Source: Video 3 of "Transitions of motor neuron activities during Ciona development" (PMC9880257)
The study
The authors follow the left and right MN2 motor neurons (MN2L, MN2R) of the ascidian Ciona robusta from tailbud embryo to tail absorption by calcium imaging, and also stimulate each neuron with light.

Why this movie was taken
It belongs to the optogenetic experiment on swimming larvae (St. 27), fixed to a glass-based dish by the dorsal side. Confocal microscopy; grey is transmitted light (DIC), red is mCherry fused to the light-gated channel hChR2(E123T/T159C), driven mosaically by a Neurog promoter in MN2s and some other neurons. Red marks where the channel is expressed; it does not report activity. Two parts follow one another: first MN2L, then MN2R, is irradiated with a 488-nm laser for 0.3 s at a time, limited to a region on the target neuron. The white box, which changes position between parts, is presumably that region (it is not labelled). Stimulation timing is said to be indicated at bottom left. Frame interval and scale are not given.

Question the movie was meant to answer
What, if anything, does the tail do when one MN2 is stimulated alone, and does it depend on which side is stimulated?

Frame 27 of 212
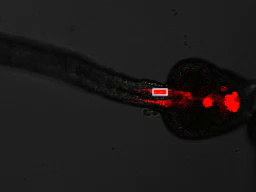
The swimming circuit of this *Ciona* larva is in place, and one side of its motor output is about to be tested alone. In the trunk, mCherry-tagged channelrhodopsin marks large anterior cell groups, probably in the brain, and paired left and right streaks at the trunk-tail junction, where MN2 neurons of the motor ganglion send processes into the tail. The label shows which cells carry the channel, not which are firing.

From other work, ascidian motor neurons release acetylcholine onto the muscle bands flanking the notochord. Electrical coupling spreads excitation within a band, and crossed inhibition in the motor ganglion helps the two sides alternate during swimming. Blue light should open the channel, let cations in and depolarise the chosen MN2. If that suffices to drive its own muscle, the tail should bend toward that side; if it recruits the wider circuit, alternating beats could follow.

The box encloses labelled MN2 on the side that should be the larva's left, assuming a dorsal view, while its labelled partner lies outside. No stimulus mark is visible, so this is probably the baseline. The tail is gently curved toward the targeted side, but one frame cannot separate resting posture from ongoing movement.

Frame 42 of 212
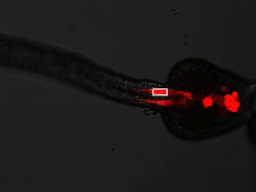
The tail motor system is quiet over this interval. The tail keeps its gentle curve toward the targeted side from trunk to distal end, with no flick or alternating beat beyond slight frame-to-frame shifts. This settles the question left open earlier: the curve is a resting posture held across these frames, not a bend caught in progress. Both muscle bands are probably not being driven strongly enough to bend the tail, although weak, subthreshold activity in either MN2 would not be seen here.

No stimulus mark appears, so the box over the presumed MN2L most likely shows where the light will be delivered, and this is not a failed response. The steady tail also suggests that the imaging light alone is not activating the channel strongly enough to move it. That makes a useful baseline: an abrupt bend after a marked pulse would be easier to attribute to the targeted neuron than to spontaneous swimming, though one pulse would not exclude coincidence.

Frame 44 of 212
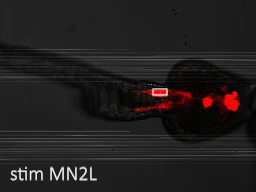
MN2L has now been stimulated, and the tail answers with a sudden movement that interrupts the quiet baseline. The light comes as repeated bursts, probably seen as stray-light streaks across the scan. In the first marked frame most of the tail was scanned before the first burst, so its stillness there measures no delay. In the current frame the distal tail, scanned after two bursts, still lies near rest. The base, scanned after a third, has swung toward the untargeted side, its flank bulging there by roughly two-thirds of the tail's width before curving back toward the targeted side.

That curve fits the left muscle band shortening while the opposite flank is stretched, but the tail was moving during the scan, so direction and size are provisional. The same effect probably explains why the untargeted MN2 process veers away from its partner.

Probably light opened the channels, MN2L depolarised, and acetylcholine release excited the muscle on its side. Either the first two bursts were not enough, or an earlier twitch went unsampled. No alternating beat is evident yet, and a light-startled circuit or spontaneous flick remains possible until the response repeats.

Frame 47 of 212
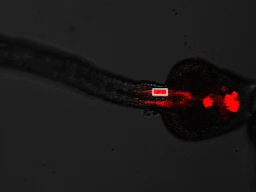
MN2L stimulation has produced a brief movement, not sustained swimming: the tail reaches its fullest bend in one scan, is nearly back at rest in the next and then settles. At the peak, both labelled MN2 processes swing together toward the untargeted side by about a third of the tail's width, MN2L slipping partly out of its box. The whole visible tail lies on the untargeted side of its resting line, yet it curves concave toward the targeted side. The response is therefore leftward in curvature, not in position. The shared shift supports reading the earlier divergence of the two processes as a scanning effect.

The inner side of that curve suggests left-muscle shortening, with the base pushed the opposite way as the long tail resists moving through the water. Right-muscle contraction at the base remains possible, because the tail moved during the scan and its tip is out of view.

The light bursts end early in the peak scan, and recovery comes within the next one, before the stimulus mark is lost, so the mark does not track contraction. The tail returns to within about a tenth of its width of rest. Probably excitation waned, the muscle relaxed and the elastic notochord straightened the bend. No repeated beating is visible, although faster beats could be missed.

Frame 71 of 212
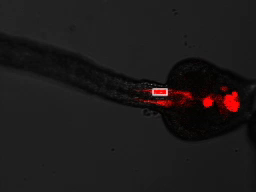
MN2L is stimulated a second time, and the tail again moves only around the pulse. After the first response the tail held its resting curve with no delayed swimming, so that activation did not start lasting rhythmic output. When the "stim MN2L" mark returns, the tail first looks at rest. One frame later its targeted flank turns from gently convex to concave, and the tail beyond the base lies toward the untargeted side of rest, as in the first response. It is still slightly displaced that way in the next frame. Both MN2 processes shift only a little, in the same direction, so these views probably catch the bend subsiding and its full size is unknown. The tail also looks thinner than at rest, which fits movement during the scan.

By the current frame the tail is back near its resting curve. A second movement of matching direction, coinciding with the light, makes a chance flick less likely and fits brief left-muscle excitation followed by relaxation. It does not exclude a light-startle response or excitation relayed through the motor ganglion; stimulating MN2R will test whether the side matters.

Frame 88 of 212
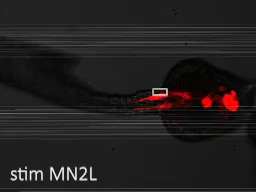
Repeated stimulation of MN2L now produces a second large bend, matching the first in direction and about equal to it in size. Two shorter stimulations come first. Each shows only two bursts of light where the effective ones show more, and the tail moves by less than a tenth of its width. Either so brief a train drives the muscle too weakly, or a twitch was missed or not included. When the mark returns once more, only the tail base bulges toward the untargeted side at first; then in the current frame the targeted flank becomes deeply concave while the base and visible tail swing toward the untargeted side.

This strengthens the case for left-muscle shortening, probably driven by acetylcholine release from depolarised MN2L, with the base displaced as a mechanical counter-swing. Both MN2 processes shift together, so MN2L largely leaves the box while MN2R moves farther away, making direct activation of MN2R unlikely in this posture. The distal outline is probably stretched by motion during the scan. Recovery is not yet visible, nor is a bend toward the other side, so one-sided drive fits better than alternating swimming, though unsampled beats remain possible.

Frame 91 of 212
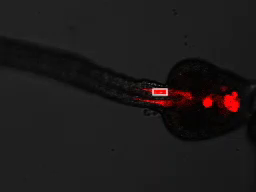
The tail has relaxed from its strong bend almost as fast as it formed, so MN2L stimulation again gives one transient movement rather than a bout of swimming. One frame after the peak, the deep concavity on the targeted flank is gone and both MN2 processes have swung most of the way back, returning MN2L to its box. The tail still lies up to a fifth of its width toward the untargeted side. That remainder shrinks to less than a tenth in the next frame and is gone by the current one, with no visible swing past rest.

The streaks, probably stray stimulation light, end early in the scan that first shows the recovering tail. Left-muscle drive therefore probably fades soon after the light: channels close, MN2L repolarises, acetylcholine release falls, and the stiff notochord helps restore posture. The smooth return needs no right-muscle contraction, though a brief one between frames cannot be excluded.

The stimulus mark outlasts most of the recovery here too. Repeated, brief, same-direction bends favour local motor drive over a self-sustaining rhythm, but side dependence still awaits MN2R.

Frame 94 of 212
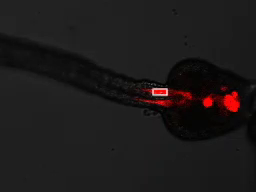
The tail motor system is quiet again after the third MN2L response. The tail keeps its resting curve, with at most a slight shift of the distal part toward the targeted side, too small to count as a new bend. Both MN2 processes hold their places, with MN2L still lying in its box, and no stimulus mark is visible.

The strong bend therefore leaves no visible after-discharge, rebound to the other side or delayed swimming, at least in this short window. Muscle on both sides has probably returned to low drive, and the tiny distal shift may be passive settling against the water, though weak residual tone is possible. Subthreshold activity in the motor ganglion would not show here, because the label reports channel expression only.

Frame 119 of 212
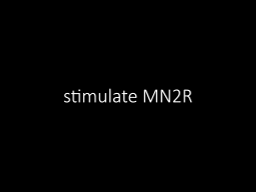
The MN2L test is over and the larva is out of view: the title card announces MN2R stimulation, so nothing about the motor system can be read at this moment. The last view of the tail showed it at rest, and any activity between the two parts is unrecorded here.

The switch of side is the key control. If each MN2 mainly excites the muscle band on its own side, MN2R should bend the tail toward the right, mirroring the MN2L response. A bend toward the left again would instead suggest a general light response, a circuit with a fixed output, or a mechanical bias, since the resting tail already curved left. Alternating beats would point to recruitment of the wider motor ganglion. A weaker response would be harder to interpret, because mosaic expression may give the two neurons different amounts of channel.

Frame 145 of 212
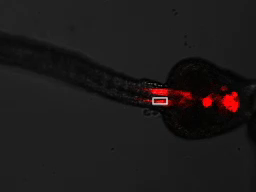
The larva is back in view and its tail motor system appears to be at rest before the side-switch test. The tail lies in much the same posture as before, angled toward the larva's left, with sharp edges and both MN2 processes aligned, so the MN2L bends seem to have left no lasting change in shape. One frame after the title card cannot exclude movement in between.

The box now surrounds the thinner labelled process on the right, presumably MN2R, and leaves MN2L outside. No stimulus mark is visible, so stillness here is probably baseline, not a failed response.

The mCherry signal is narrower in MN2R than in MN2L. If this reflects less channel, as mosaic expression could produce, light might depolarise MN2R less; focus could also contribute. The two processes lie close together, so scattered light reaching strongly labelled MN2L is possible. A rightward bend, away from the resting lean, would argue against that and for right-muscle drive.

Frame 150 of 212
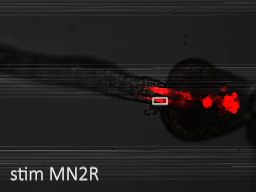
Stimulating MN2R makes the tail bend the other way, which is the first sign that the response depends on side. The tail holds its left-leaning rest until the "stim MN2R" mark appears; in that first marked frame it was probably scanned before the light came on, so its stillness there does not measure a delay. In the current frame the visible distal tail has dropped toward the larva's right, its left flank bulges nearer the base, and both MN2 processes tilt slightly left. This roughly mirrors the MN2L response: curvature toward the stimulated side, with a small opposite swing at the base.

Probably MN2R depolarised and released acetylcholine onto the right muscle band, shortening it against the resting lean. That weakens the idea of light spreading to MN2L, a fixed startle output or a mechanical bias. The most distal visible part still angles left, perhaps through lag in the water or motion during scanning. The bend's peak is uncertain, and one trial cannot exclude a chance flick.

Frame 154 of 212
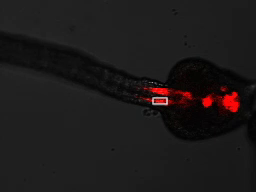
The tail has recovered from the MN2R bend almost as fast as it formed, so right-side stimulation also gives one transient movement and not a bout of swimming. One frame after the bend, the visible tail has swung back to its leftward lean and slightly past it, by about a tenth of its width. It then holds close to that line, still a little left of where it started, with both MN2 processes aligned.

The stray-light streaks end early in the scan that catches this return, as with MN2L, so right-muscle drive probably fades soon after the light: MN2R repolarises, acetylcholine release falls, and the notochord's elasticity restores posture. The return is leftward, the same direction a left-muscle contraction would give. The small offset left of rest could be a brief left contraction, but it is no larger than a mild elastic overshoot or a small change in resting tone or mount would give, and nothing oscillates after it. Passive recoil is therefore enough.

The stimulus mark again outlasts the movement. Repeat MN2R pulses are still needed to rule out coincidence.

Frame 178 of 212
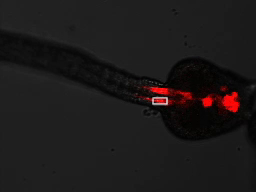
MN2R is stimulated a second time, and the tail base again moves with the pulse, though only slightly in the views available here. Before it, the tail held its leftward resting lean, with no delayed swimming after the first MN2R response. When the "stim MN2R" mark returns, both MN2 processes tilt together toward the left and the left flank bulges a little beyond the base.

That matches the small opposite swing at the base during the first MN2R bend, so it fits renewed right-muscle drive, probably through acetylcholine from depolarised MN2R. The distal tail does not swing clearly to the right here. This moment may catch the start or end of a bend whose peak was missed, or a weaker contraction, so it supports side dependence without confirming it.

By the current frame the tail is back at rest and stays there, with no beating or visible rebound. Brief excitation followed by passive recoil is still enough to explain this.

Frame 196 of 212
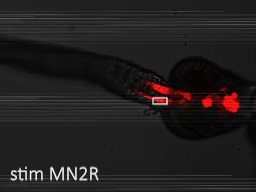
MN2R stimulation again moves the tail toward the larva's right, weakly at one pulse and clearly at the next, so the side dependence is repeating. At the weaker pulse the tail looked at rest when the "stim MN2R" mark first returned. It then shifted right by up to a fifth of its width, with the base moving slightly right too instead of counter-swinging. Part of that offset lasted after the mark cleared, then disappeared before the next pulse. This is a small contraction or the end of a larger one that was missed.

At the next pulse, in the current frame, the base swings left at the trunk-tail junction, the left flank bulges, and the right flank turns concave as the distal tail levels out from its leftward lean. This mirrors the MN2L bends and fits right-muscle shortening with a counter-swing at the base, probably driven by acetylcholine from depolarised MN2R. MN2L lies slightly farther from the box, making stray activation less likely in this posture. The bend looks shallower than MN2L's strongest; less channel, the opposing resting lean or a missed peak could explain that. Recovery is not yet visible, nor are alternating beats.

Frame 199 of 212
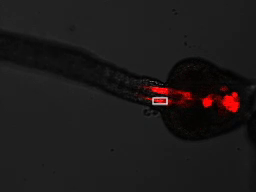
The MN2R response moves along the tail before ending, and again no swimming bout follows. One frame after the base bent most, both MN2 processes swing back toward rest and the left-flank bulge flattens, yet the more distal tail now lies farther to the larva's right than before, by about a third of its width from rest. The previous frame therefore did not catch the distal swing at its fullest, so it may have understated this response.

The distal tail may lag passively against the water, or excitation may spread tailward through the gap-junction-coupled muscle of the right band [PMC5140270]. Recordings from swimming ascidian larvae found muscle along one side activated almost simultaneously, with the travelling wave arising mechanically [PMC2822779], which favours lag here, but these frames cannot separate the two. Stray-light streaks still cross the tail in that scan, so light was probably still on.

By the next frame the tail regains its leftward lean, within about a tenth of its width, and then holds it after the mark clears. Fading right-muscle drive and notochord recoil suffice. Repeated bends toward the stimulated side support mainly same-side output, though beats between frames remain possible.

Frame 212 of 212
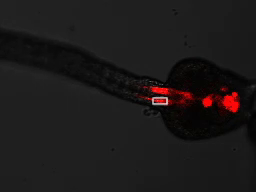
MN2R is stimulated once more and the tail base responds again, so the side-dependent pattern holds to the end. The tail rests in its leftward lean until the "stim MN2R" mark returns. Then both MN2 processes tilt left, farther than at any other MN2R pulse, and the right flank near the base draws inward by more than a quarter of the tail's width. The distal tail shows no clear rightward swing, and the tail looks oddly narrow beyond the base, probably because it moved during the scan, so the bend's full size is unknown. It is nearly at rest one frame later and stays there after the mark clears.

Across the movie, MN2L and MN2R move the base in opposite directions in all but one weak MN2R response, and the clearest bends curve toward the stimulated side. Each MN2 therefore probably drives mainly its own muscle band, and a brief train of light starts no visible swimming bout. Sustained alternation probably needs wider motor ganglion input. Muscle activity was not recorded, no channel-free larva is shown, and faster beats could be missed.

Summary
Light-gated channels in MN2 let one side of the larval motor output be driven alone. Light probably depolarises the chosen neuron, which releases acetylcholine onto its muscle band; the muscle shortens, then relaxes as the elastic notochord restores posture. Stray-light streaks show that a full stimulation is a train of five bursts, spanning about three scans. Whether the stated 0.3 s is one burst or the whole train is unclear, so only frame numbers give timing.

The tail first rested with a leftward lean (frames 27–42). MN2L stimulation displaced the base by 44, with a full bend at 45 and near recovery at 46–47. A smaller movement in the same direction was caught at 67–68. Two shortened trains (78 and 85, two bursts visible each) gave almost no movement. A second large left bend followed at 88, relaxing by 91. After the title card (119), MN2R stimulation bent the tail rightward at 150, with recovery by 154. A slight movement followed at 166, a small rightward shift at 181–183, a clearer right bend at 196 that moved distally at 197 before recovery by 199, and a strong base response at 208. No sustained swimming was visible.

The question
Stimulating one MN2 makes the tail bend briefly and return to rest, and the direction depends on the side. MN2L gives bends concave to the left (44–45 and 88); MN2R gives bends concave to the right (150 and 196–197). Direction here means curvature: during the MN2L bends the visible tail actually lies to the right of its resting line, because the base counter-swings. Returns to rest by 91, 154 and 199 show no visible swimming bout.

The movie answers the question clearly for side dependence in this larva, but partly for mechanism. All five MN2R trains and all three full MN2L trains were followed by movement, but several responses were caught only in part. Light spread and wider circuit recruitment are not excluded, and fast beats could be missed. Muscle activity and a channel-free control are absent, and left-right identity assumes a dorsal view.

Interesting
The tail base swings away from the stimulated side while the tail beyond curves toward it (45, 88, 196), and one right bend peaked later distally. Water resistance or spreading muscle excitation could explain this. In swimming larvae, muscle along one side is activated almost simultaneously and the wave is mechanical [PMC2822779], which favours water resistance. I am fairly sure of the counter-swing and unsure of its cause; the small response at 181–183 lacked it. High-speed imaging with muscle calcium would help.

The resting tail lies about a fifth of its width farther left at 212 than at 42 or 71. The shift came in small steps, some of them without a stimulus, and partly reversed between 182 and 191. Slippage of the mount, changing muscle tone or a slow rebound could cause it; unstimulated larvae and muscle relaxants would test it.

MN2L's largest bends exceed MN2R's: the labelled processes shift about a third of the tail's width, against a fifth. MN2 contacts with left and right muscle are nearly equal in the connectome [PMC5140270], so wiring is an unlikely reason. The mCherry signal over the same stretch, with neither process boxed, is nearly twice as strong in MN2L, so unequal channel remains a candidate, though focus and display saturation limit that comparison. The opposing lean or sampling may also contribute. Quantified mCherry, light titration and fast imaging across many larvae would help.

